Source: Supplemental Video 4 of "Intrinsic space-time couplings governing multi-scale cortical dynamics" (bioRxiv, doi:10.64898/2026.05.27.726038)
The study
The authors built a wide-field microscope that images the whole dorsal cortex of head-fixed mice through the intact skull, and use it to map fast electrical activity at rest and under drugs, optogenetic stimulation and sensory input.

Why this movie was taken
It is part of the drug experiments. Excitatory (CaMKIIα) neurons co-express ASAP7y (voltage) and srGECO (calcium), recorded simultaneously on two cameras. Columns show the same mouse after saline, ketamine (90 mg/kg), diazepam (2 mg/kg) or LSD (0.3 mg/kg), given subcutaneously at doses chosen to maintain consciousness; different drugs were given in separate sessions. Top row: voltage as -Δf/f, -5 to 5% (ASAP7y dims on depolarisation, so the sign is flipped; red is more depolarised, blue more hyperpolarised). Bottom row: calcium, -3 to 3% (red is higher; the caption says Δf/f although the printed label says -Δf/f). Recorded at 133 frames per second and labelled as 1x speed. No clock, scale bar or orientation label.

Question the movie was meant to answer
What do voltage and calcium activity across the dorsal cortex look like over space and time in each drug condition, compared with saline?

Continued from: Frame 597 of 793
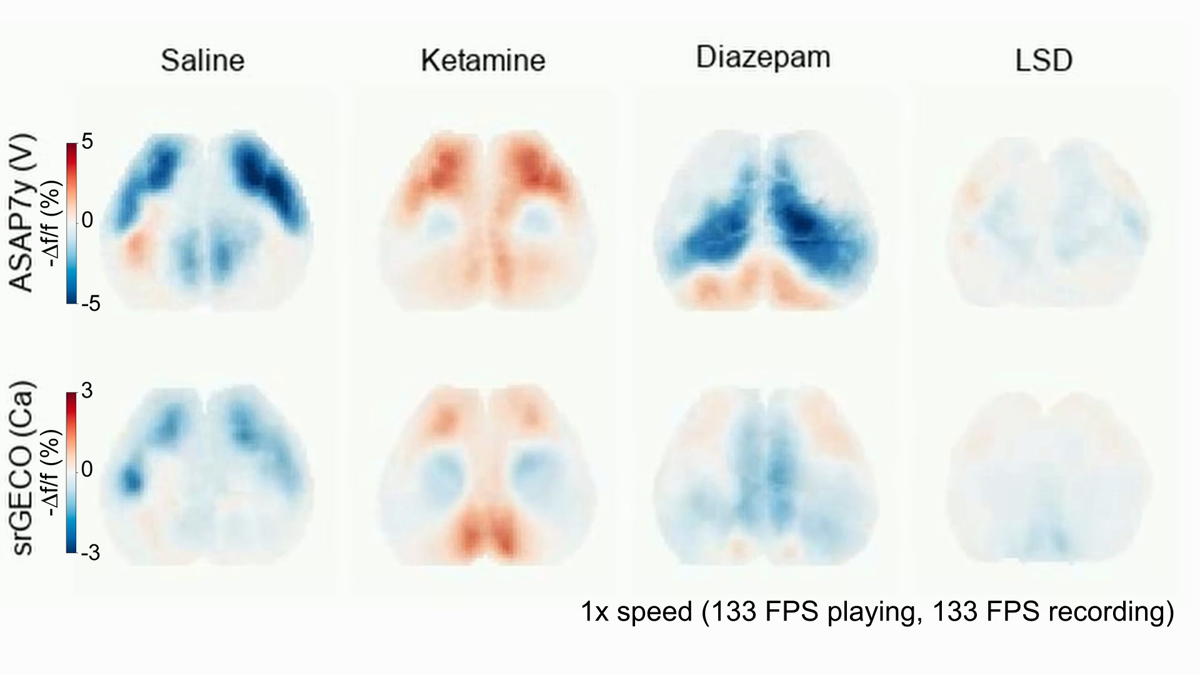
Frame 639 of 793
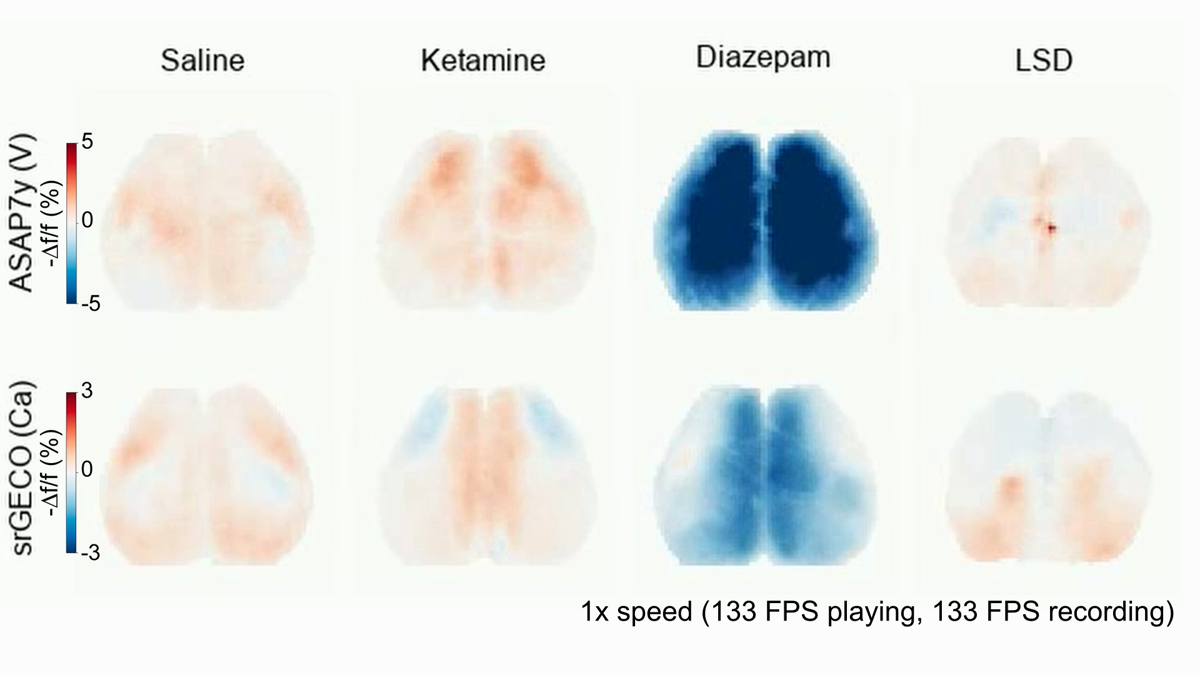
After diazepam, excitatory neurons in paired central foci swing between deep hyperpolarisation and strong depolarisation, with troughs about 0.5 to 0.6 s apart. Three are partial, sparing visual, frontolateral, then patchy frontal and posterolateral areas; the fourth takes the whole sheet past the scale, perhaps when separate local cycles align. Calcium mostly swings with voltage about 0.1 s later, so one central trough begins while frontolateral and posterior calcium is still raised.

After ketamine, strong frontal depolarisations recur about every 0.25 to 0.4 s, several against posteromedial hyperpolarisation. The strongest collapses into a frontal trough while retrosplenial cortex depolarises. Frontal and retrosplenial calcium follow these opposing swings, which then weaken.

After saline, the frontolateral trough rebounds within about 0.1 s, and a second, deeper one follows about 0.25 s after the first. Calcium surges around its rebound in the lateral spot that had lost it, probably synchronous somatosensory spiking. Later, visual calcium rises despite near-baseline voltage.

After LSD, paired lateral spots depolarise and their calcium follows within about 0.2 s, a plausible neural event. A vessel-like midline voltage pattern then repeatedly reverses, probably movement or blood contamination, while calcium rises centrally, then posteriorly.

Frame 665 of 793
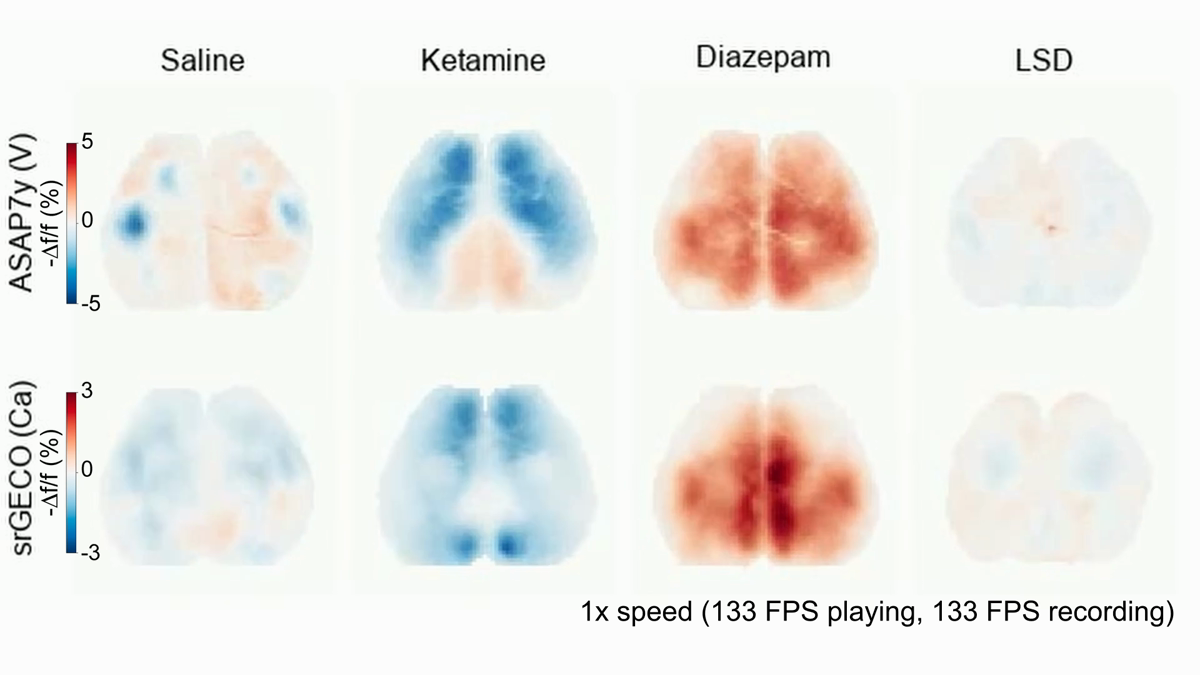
After diazepam, excitatory neurons complete another up-down cycle in about 0.8 s, and lateral, probably somatosensory, cortex now restarts first. A strong depolarisation with high medial calcium thins, weak and patchy troughs come and go, and within about 0.2 s a deep trough takes both hemispheres. Paired lateral areas then depolarise while medial cortex is still hyperpolarised and calcium lowest. Within about 0.1 s the sheet is depolarised, and retrosplenial calcium is highest about 0.1 s after that, probably synchronous rebound spiking.

After ketamine, broad depolarisation retreats to frontolateral cortex, then the whole sheet hyperpolarises. Central foci depolarise briefly, mainly on one side, and frontolateral cortex then bursts past the scale about 0.1 s later against hyperpolarised retrosplenial cortex. Frontal calcium rises with and just after this burst, outlasting its voltage. Retrosplenial cortex then depolarises against frontal hyperpolarisation.

After saline, paired lateral and smaller frontal spots hyperpolarise together, perhaps coupled whisker sensory and motor areas.

After LSD, midline voltage and calcium signals brighten together in raw fluorescence, supporting movement or blood contamination.

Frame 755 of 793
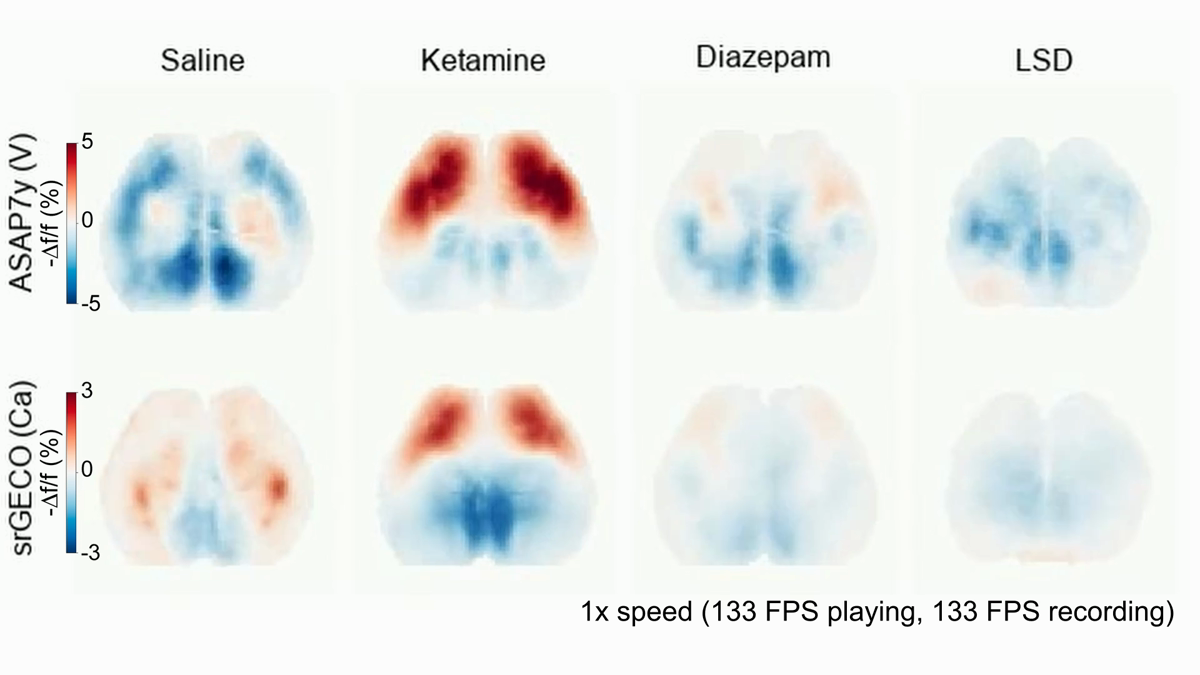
After ketamine, frontal and posteromedial excitatory neurons keep trading activity, with one side sometimes dropping out. Frontolateral bursts recur irregularly, often against hyperpolarised retrosplenial cortex, with frontal calcium raised during or just after them. Between bursts, most of the sheet hyperpolarises or retrosplenial cortex depolarises; in one cycle depolarisation moves from frontal-central cortex to posteromedial cortex, where calcium becomes very high, showing the backward direction again.

After diazepam, paired central foci plunge past the scale while visual cortex has already depolarised; within about 0.2 s the pattern inverts, the foci depolarising while frontal and visual cortex hyperpolarises. Later troughs stay partial, taking frontal and then posteromedial cortex, and calcium swings shrink, perhaps because local cycles no longer align.

After saline, calcium rises in the lateral spots as their trough clears. Deep frontolateral troughs appear later, the second followed by repeated sensorimotor troughs over about 0.6 s. The last trough takes posteromedial and frontolateral cortex, sparing somatosensory patches, where calcium is raised.

After LSD, paired calcium dips come first. Vessel-like midline signals then dim strongly, brighten and later repeat this in weaker form, in both raw signals at once, supporting contamination. Finally, central and posteromedial hyperpolarisation accompanies broadly low calcium; their opposite raw changes favour a genuine brief down state.

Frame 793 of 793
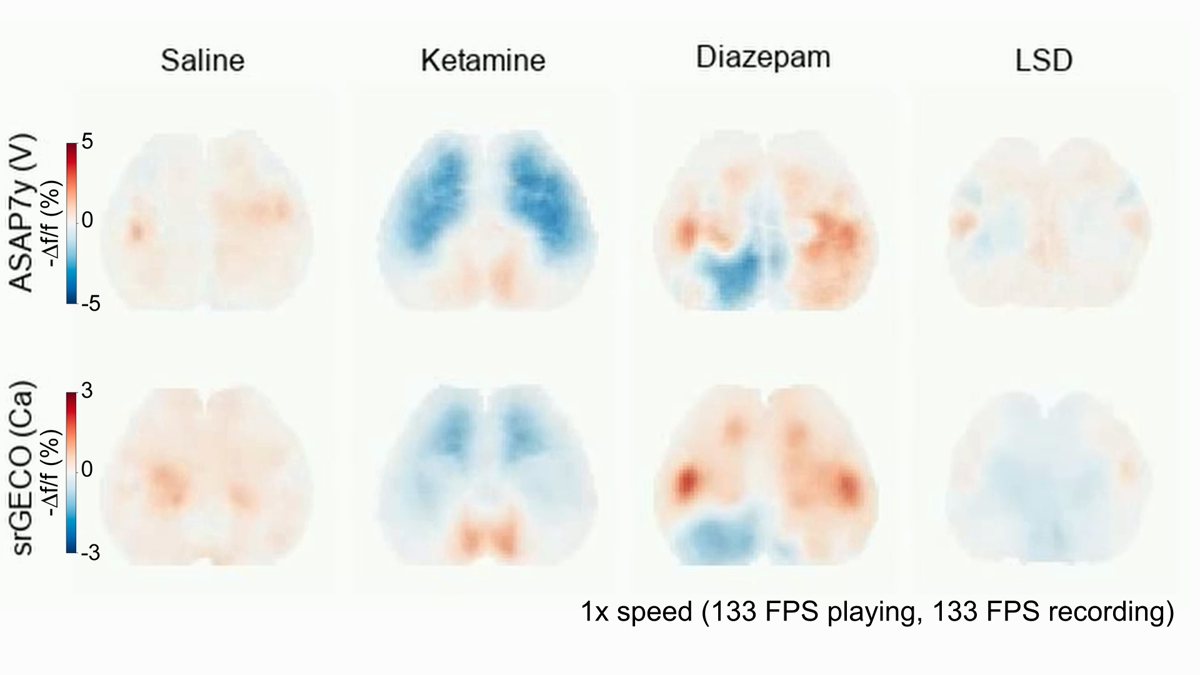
After diazepam, excitatory neurons fall into another deep trough, so the fading I noted was temporary, and visual cortex again keeps its own timing. It hyperpolarises while frontal-central cortex is depolarised, then depolarises slightly as frontal and central cortex plunges past the scale. On the rebound, visual hyperpolarisation is stronger in one hemisphere, then about 0.2 s later in the other, with calcium low there. Callosal coupling therefore does not enforce symmetry. Paired lateral, probably somatosensory, spots carry the highest calcium, fitting rebound spiking.

After ketamine, the front-back rhythm persists: frontal bursts recur twice before posteromedial depolarisation lasting about 0.2 s gives way to a trough, then a sensorimotor and frontal burst, and finally frontal hyperpolarisation. Calcium matches each swing but peaks farther forward during the last burst, suggesting denser frontal spiking.

After saline, frontolateral cortex does not settle at once: deep troughs recur about 0.4 s apart, each followed by a rebound, with calcium following the first clearly. Activity then settles to weak paired calcium foci.

After LSD, weak broad depolarisation and calcium replace the trough within about 0.25 s. Posteromedial cortex then hyperpolarises once more, with calcium there following, before changes become small; repeated matching of voltage and calcium supports genuine down states.

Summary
Cortical areas share drive through thalamus, neighbouring areas and the callosum, and local inhibition restrains them. The recording lasts about 30 s: after a title, displayed frames are about 42 ms apart, so many recorded frames are skipped. Pooled excitatory voltage moved in different patterns in each session. After saline, quiet periods were broken by brief deep troughs, mostly frontal or sensorimotor, often paired with rebounds, and by one bout of roughly 3-Hz alternation among areas (frames 355–379, about 12 s in). After ketamine, retrosplenial cortex cycled about 1.6 times a second, loosely trading activity with frontolateral cortex; one wave swept forward in about 0.3 s (frames 347–355), and the strongest depolarisation came at about 17 s. After diazepam, near-cortex-wide hyperpolarisation alternated with strong rebound, often every 0.8–1.1 s, until about 24.5 s, after which troughs were partial. After LSD, voltage was mostly weak, apart from a roughly 4-Hz visual and retrosplenial bout (frames 93–109) and brief later down states. After ketamine and diazepam, calcium trailed voltage by about 0.1 s; after saline and LSD the coupling was weaker.

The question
Partly. The movie clearly shows different patterns: brief regional troughs after saline (frames 231, 463), a front–back rhythm after ketamine (frames 295, 489, 579), large up–down swings after diazepam (frames 243, 507, 639), and weak voltage with diffuse calcium after LSD (frame 73), broken by the posterior bout (frame 103). Only diazepam often put more than 60% of the cortex below -2% (29 of 361 frames examined, against 2 for ketamine and none for saline or LSD). The drug-free movie from the same paper reached this extent once, so such troughs do not require diazepam. After ketamine and diazepam, calcium carries a delayed, smoother version of voltage. The movie does not establish that the drugs caused these differences: it shows one mouse, short excerpts, separate sessions, and no arousal or movement record. Vessel-like signals limit the weak saline and LSD readings, and skipped frames limit judgements of fast rhythms.

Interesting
1. After diazepam, visual cortex often left step with the rest, and at the end it was hyperpolarised mainly in one hemisphere (frame 793). Down states may combine shared loss of drive with local quiet periods. The divergence is clear; the mechanism is a guess, and in sleeping mice diazepam instead shortened silent periods and desynchronised neurons (PMC8363939). Silence visual thalamus or callosal input, and record interneurons.

2. After ketamine, retrosplenial cortex cycled within the 1–3 Hz range reported for the ketamine posteromedial rhythm (PMC8686110). Frontal cortex swung at a similar rate, but their overall correlation was near zero and the wave could reverse or lose one side. This could be two loosely coupled oscillators. Confidence in the retrosplenial rhythm is high, in the circuit low. Inhibit retrosplenial cortex optogenetically and see whether frontal bursts persist.

3. Fast bouts appeared after LSD in visual and retrosplenial cortex (frames 93–109) and after saline in posterior and sensorimotor cortex (frames 355–379). Visual–retrosplenial 5-Hz bouts occur in awake mice and increase with other 5-HT2A agonists (PMC12894671). The bouts are clear; one per session says nothing about a drug effect. Count them over long recordings at the full frame rate, with pupil and movement tracked.

